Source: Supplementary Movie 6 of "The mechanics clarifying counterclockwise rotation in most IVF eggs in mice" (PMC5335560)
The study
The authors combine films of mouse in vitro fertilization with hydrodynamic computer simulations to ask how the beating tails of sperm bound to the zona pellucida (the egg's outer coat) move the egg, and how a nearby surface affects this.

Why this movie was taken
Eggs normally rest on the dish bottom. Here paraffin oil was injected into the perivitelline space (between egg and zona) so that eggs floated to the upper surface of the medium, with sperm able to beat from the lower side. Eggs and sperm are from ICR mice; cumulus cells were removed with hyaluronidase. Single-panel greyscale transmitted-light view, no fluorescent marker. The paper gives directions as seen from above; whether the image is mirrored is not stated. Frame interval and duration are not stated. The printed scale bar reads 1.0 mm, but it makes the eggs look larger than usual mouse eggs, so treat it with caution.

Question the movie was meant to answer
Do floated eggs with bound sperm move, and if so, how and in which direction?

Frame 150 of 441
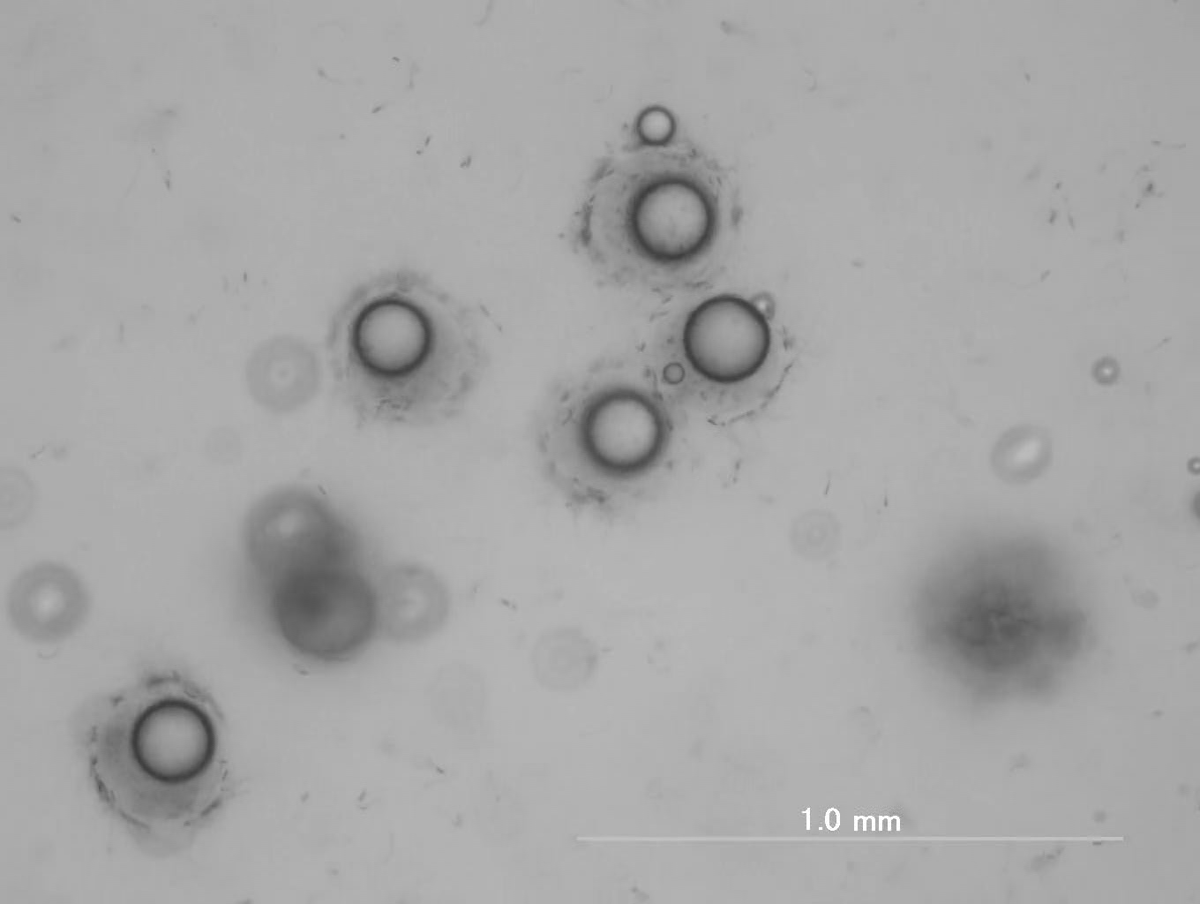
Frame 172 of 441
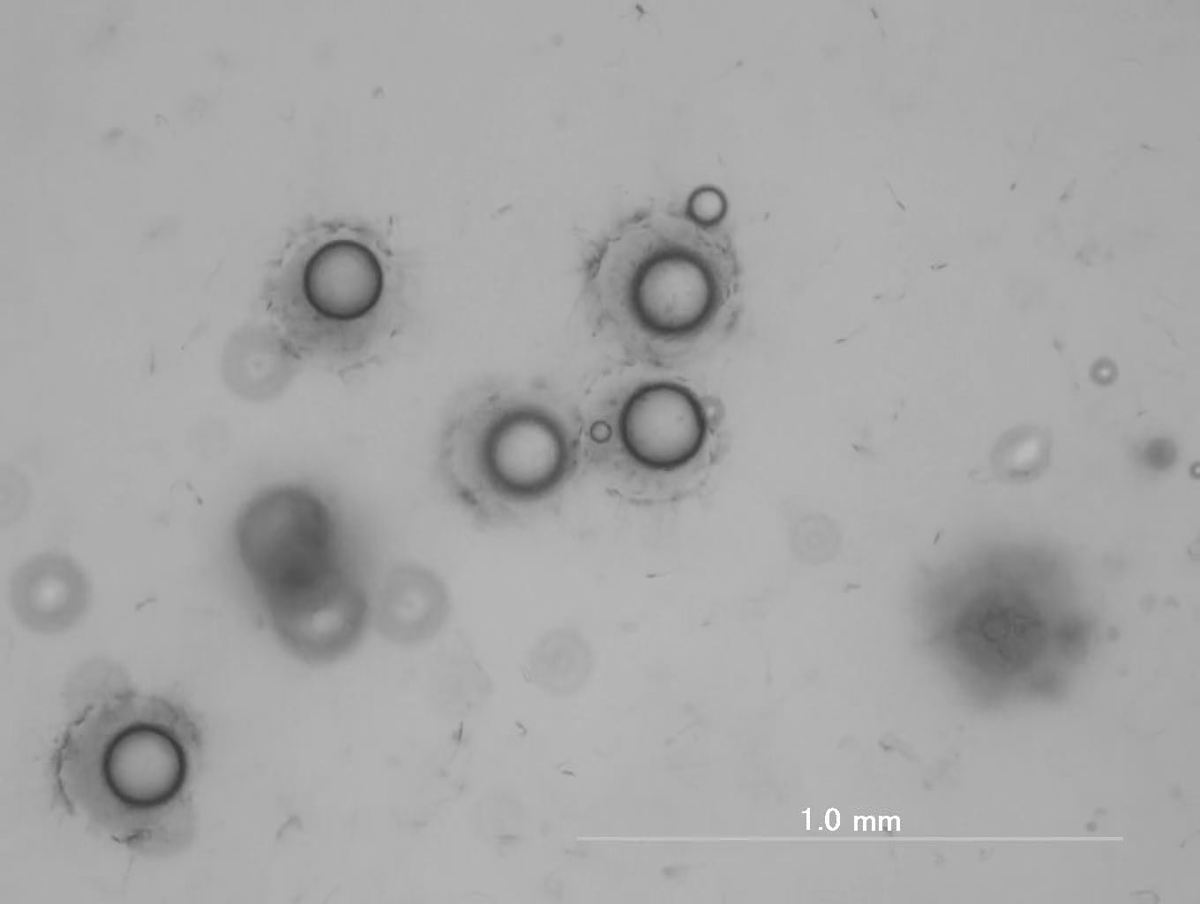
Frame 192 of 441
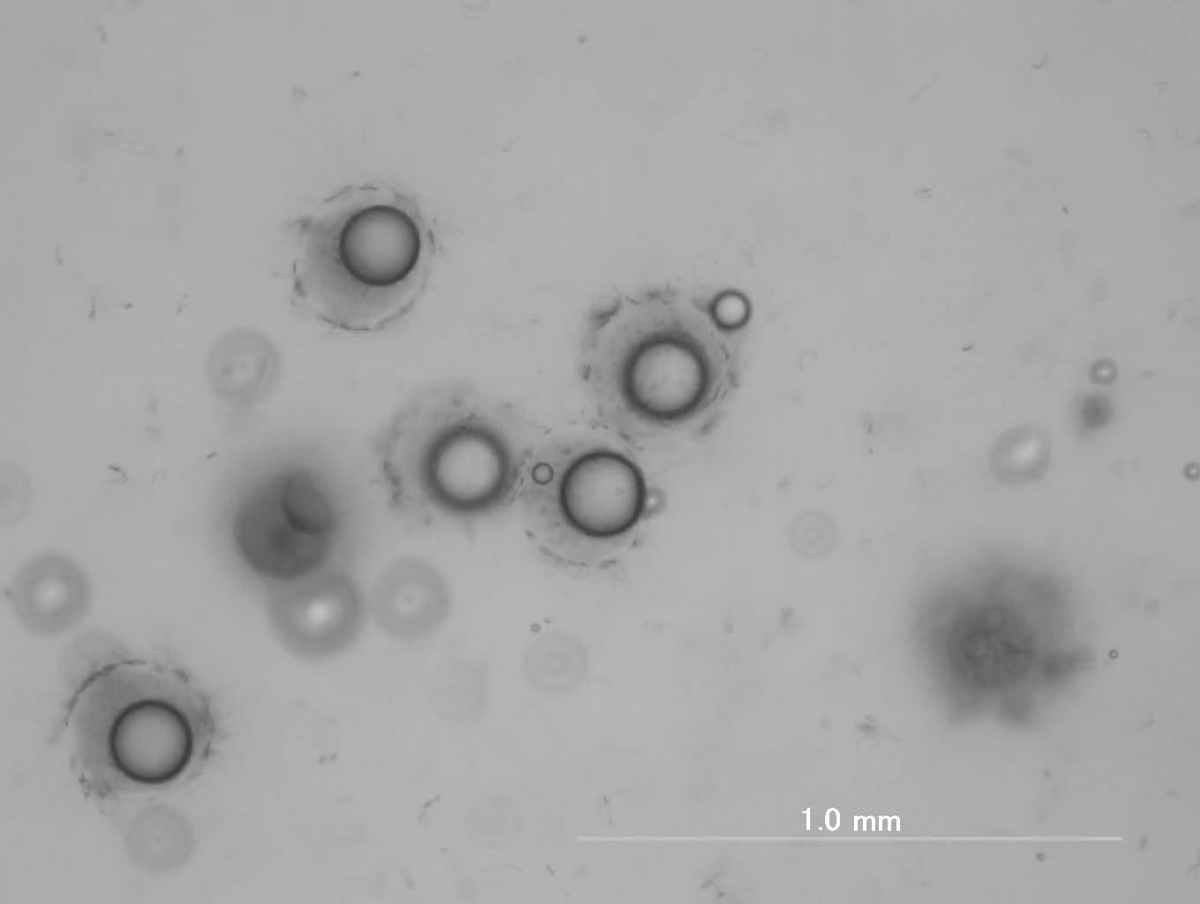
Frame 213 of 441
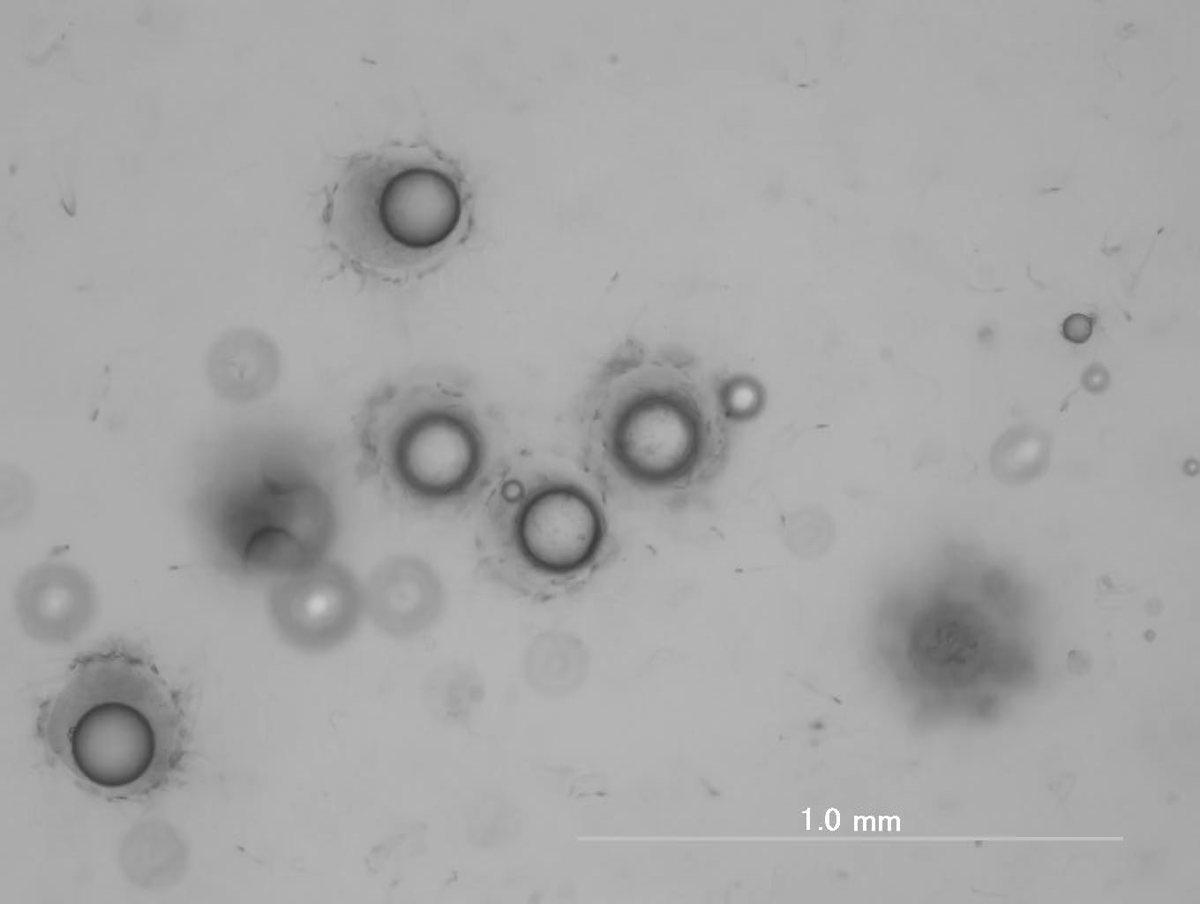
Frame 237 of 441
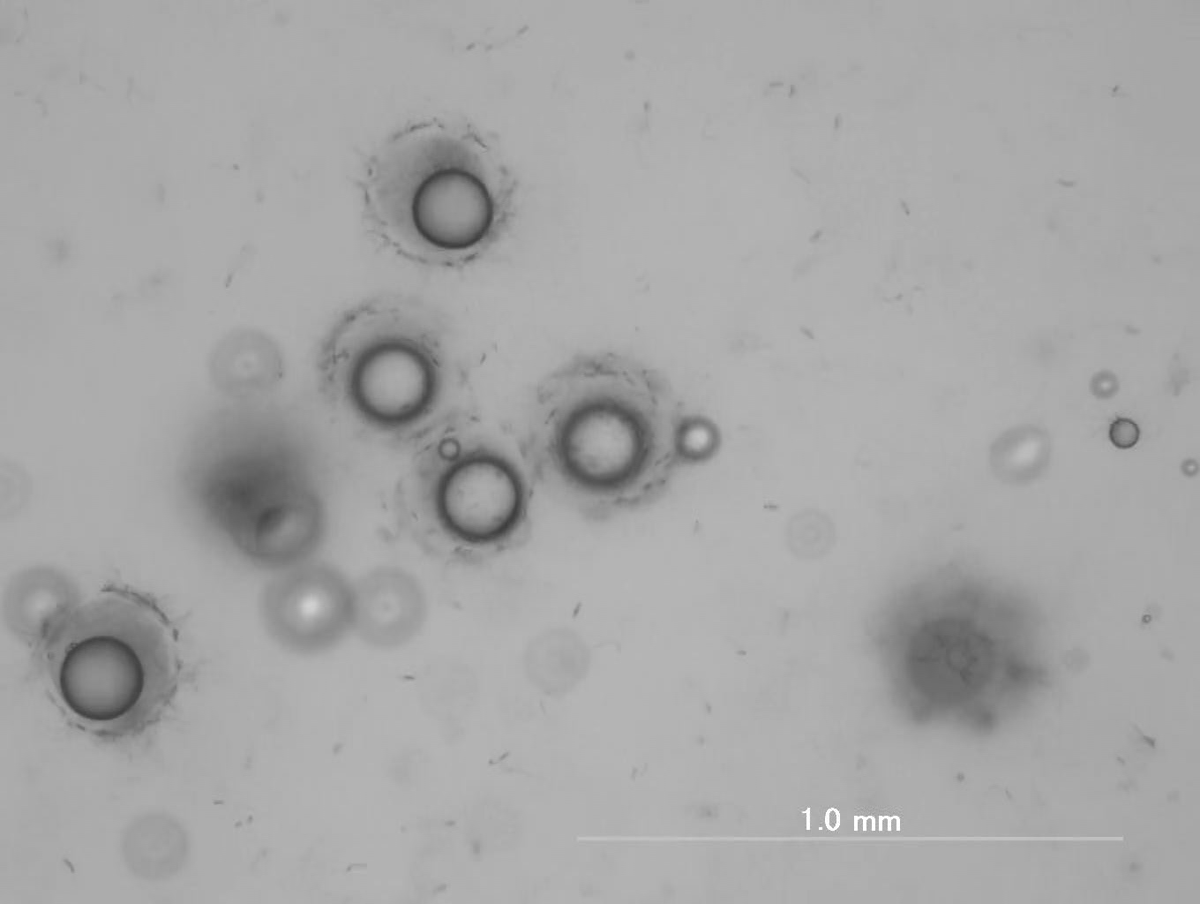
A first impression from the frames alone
A body much smaller than an egg travels in loops among nearly stationary drops. Seen: it enters near the field's edge, goes up past the stationary drops, turns back, travels down toward the shaggy egg, returns, and near the end makes a long excursion and turns again. It moves through focus and sometimes looks fringed, while neighbouring small drops barely move. One loop (about 190-237) looks counterclockwise and a late turn (about 403-441) clockwise. Inference: attached or entangled sperm may propel an oil droplet, a small cell or a zona or cumulus fragment. If so, an intact zona is not needed for sperm to move cargo, and changing loop sense suggests few tails without a fixed bias.

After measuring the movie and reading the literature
Sperm appear to push a stray oil droplet
In a dish of floating mouse eggs, one small round body, probably a stray oil droplet with a few sperm stuck to it, moves on a winding path in three dimensions with a sperm-like fringe mostly at its rear, while bare droplets nearby move far less.

When sperm bind the coat of a mouse egg, their tails can turn or drag the whole egg. Here eggs were filled with paraffin oil so that they floated. The first reader noticed something smaller also travelling. It is real, but it is one body in one movie. About a fifth of an egg's diameter, it enters at frame 150 and wanders until frame 441, over about 190 by 252 pixels. Two bare drops shifted 17 and 48 pixels net and a larger ring 4, so 'nearly stationary' is fair for most, less so for one. One turn is counterclockwise (203-231) and a late one clockwise (403-441), though these are open turns of a projected path.

The body also moves in depth. At nearly the same place it is a faint smear at frame 305 and crisp at frame 396, while a reference ring keeps its focus. Neither refocusing nor sliding along a fixed surface explains that. Eighty-four repeated frames make the motion jerky but do not create the path.

What moves it is not directly seen. Tail beats are unresolved, there is no immotile-sperm control, and flow at the body's depth was not measured. What is seen is a fringe of short dark bodies and strands, absent from a bare drop and from background (median darkness 1.21 against 0 and 0). The fringe lies behind the direction of travel in 38 of 41 uncluttered frames and 6 of 6 such time windows. With cluttered frames kept, it is 67 of 83 frames and only 6 of 9 windows; in the other three it sits to the side or slightly ahead. A test for a compression ghost had too few slow frames to decide. Pushing from behind is the best reading, not a proven one.

If time is taken from the paper's egg rotation and length from a normal zona, drag is about 8 pN and the buoyancy of pure oil about 6 pN, against 5.41 pN per sperm, so a few sperm would do. With the printed scale bar many more would be needed. The refractile rim matches the injected oil, but a film of egg material could be what the sperm hold. 'No intact zona needed' is reasonable; 'no zona material needed' is untested, and lack of turning bias cannot be shown by two turns.

The text read, Figs 3 and 4 and the supplement do not mention the body. The paper does say that sperm on sliding eggs move leeward, and single sperm driving artificial caps are known. What is left as new is the cargo: a probable oil droplet, once. High-speed imaging of live and immotile sperm with clean droplets would settle it.

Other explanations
Passive transport by flow from eggs or convection (0.1): drop 1 stayed near its place while the body passed it in projection at about 195-230, and the fringe mostly trails. Not excluded: the drops lie at another depth, drop 2 itself moved 48 px, and flow at the body's depth was not measured.
Sperm-bearing cell, polar body or zona/egg fragment rather than oil (0.25, cargo only): surface egg material could give ordinary sperm binding. The sharp refractile rim and focus behaviour like the injected oil favour oil; a coat cannot be seen.
Two or more objects joined in one track (0.07): blur changes gradually and size and fringe look alike at 213-266 and 393-441. Weakest at 300-340.
Fringe is a compression or motion ghost (0.05): strands are discrete and extend well past the rim, and the wider annulus still gives 38 of 41 clean frames behind; the slow-frame test was underpowered.
Immotile attached sperm swept back by drag while something else moves the body (0.05): possible; no other mover seen.
Focus change or stage drift (under 0.02): the reference lens kept place and focus.

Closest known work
Nearest opened: PMC5335560 (source): sperm-bound eggs spin or slide, sperm leeward when sliding. Same mechanics; cargo is a whole egg with zona.
PMC8113191 (opened by keyword): single bovine sperm captured in 9 x 20 um microcaps propel them. Same in sperm-driven artificial cargo; differs in engineered cap and one sperm.
PMC6884566 (opened by keyword): sperm bind zona-protein-coated beads; the one passage returned is about binding and sperm preparation, not propulsion.
PMC7231336 (opened by keyword): review of sperm-driven microrobots; its table as returned lists no oil droplet.
PMC4466791 (opened by keyword): 3 um beads driven by about 9 attached bacteria; different cell and scale.
PMC5604384, PMC7062730, PMC7892747 (abstract openings only): bacteria-driven beads; bacteria on rising oil drops raising drag; a drop driven by a swimmer inside.
Left as new: several sperm apparently moving a stray, probably oil, droplet, one case. Ten searches returned no such report, but they cover only open titles and abstracts.

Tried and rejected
The first tracker used misread seeds and the second locked on to a static drop at about 244-347; a check re-seeded those frames by eye. Sliding along a curved upper interface was tested as the cause of focus change and rejected: same xy, very different blur. Spin of the body about its own axis was sought in the angular kymograph; too noisy for a spin sense. The overlap of neighbouring drops contaminates the fringe angle, so clean and full sets are both given; the full set is weaker (67 of 83 frames, 6 of 9 windows). Slow-frame ghost test: too few frames to decide. The printed bar (545 px for 1.0 mm) would make eggs about 270-290 um wide, so it was not preferred for forces.

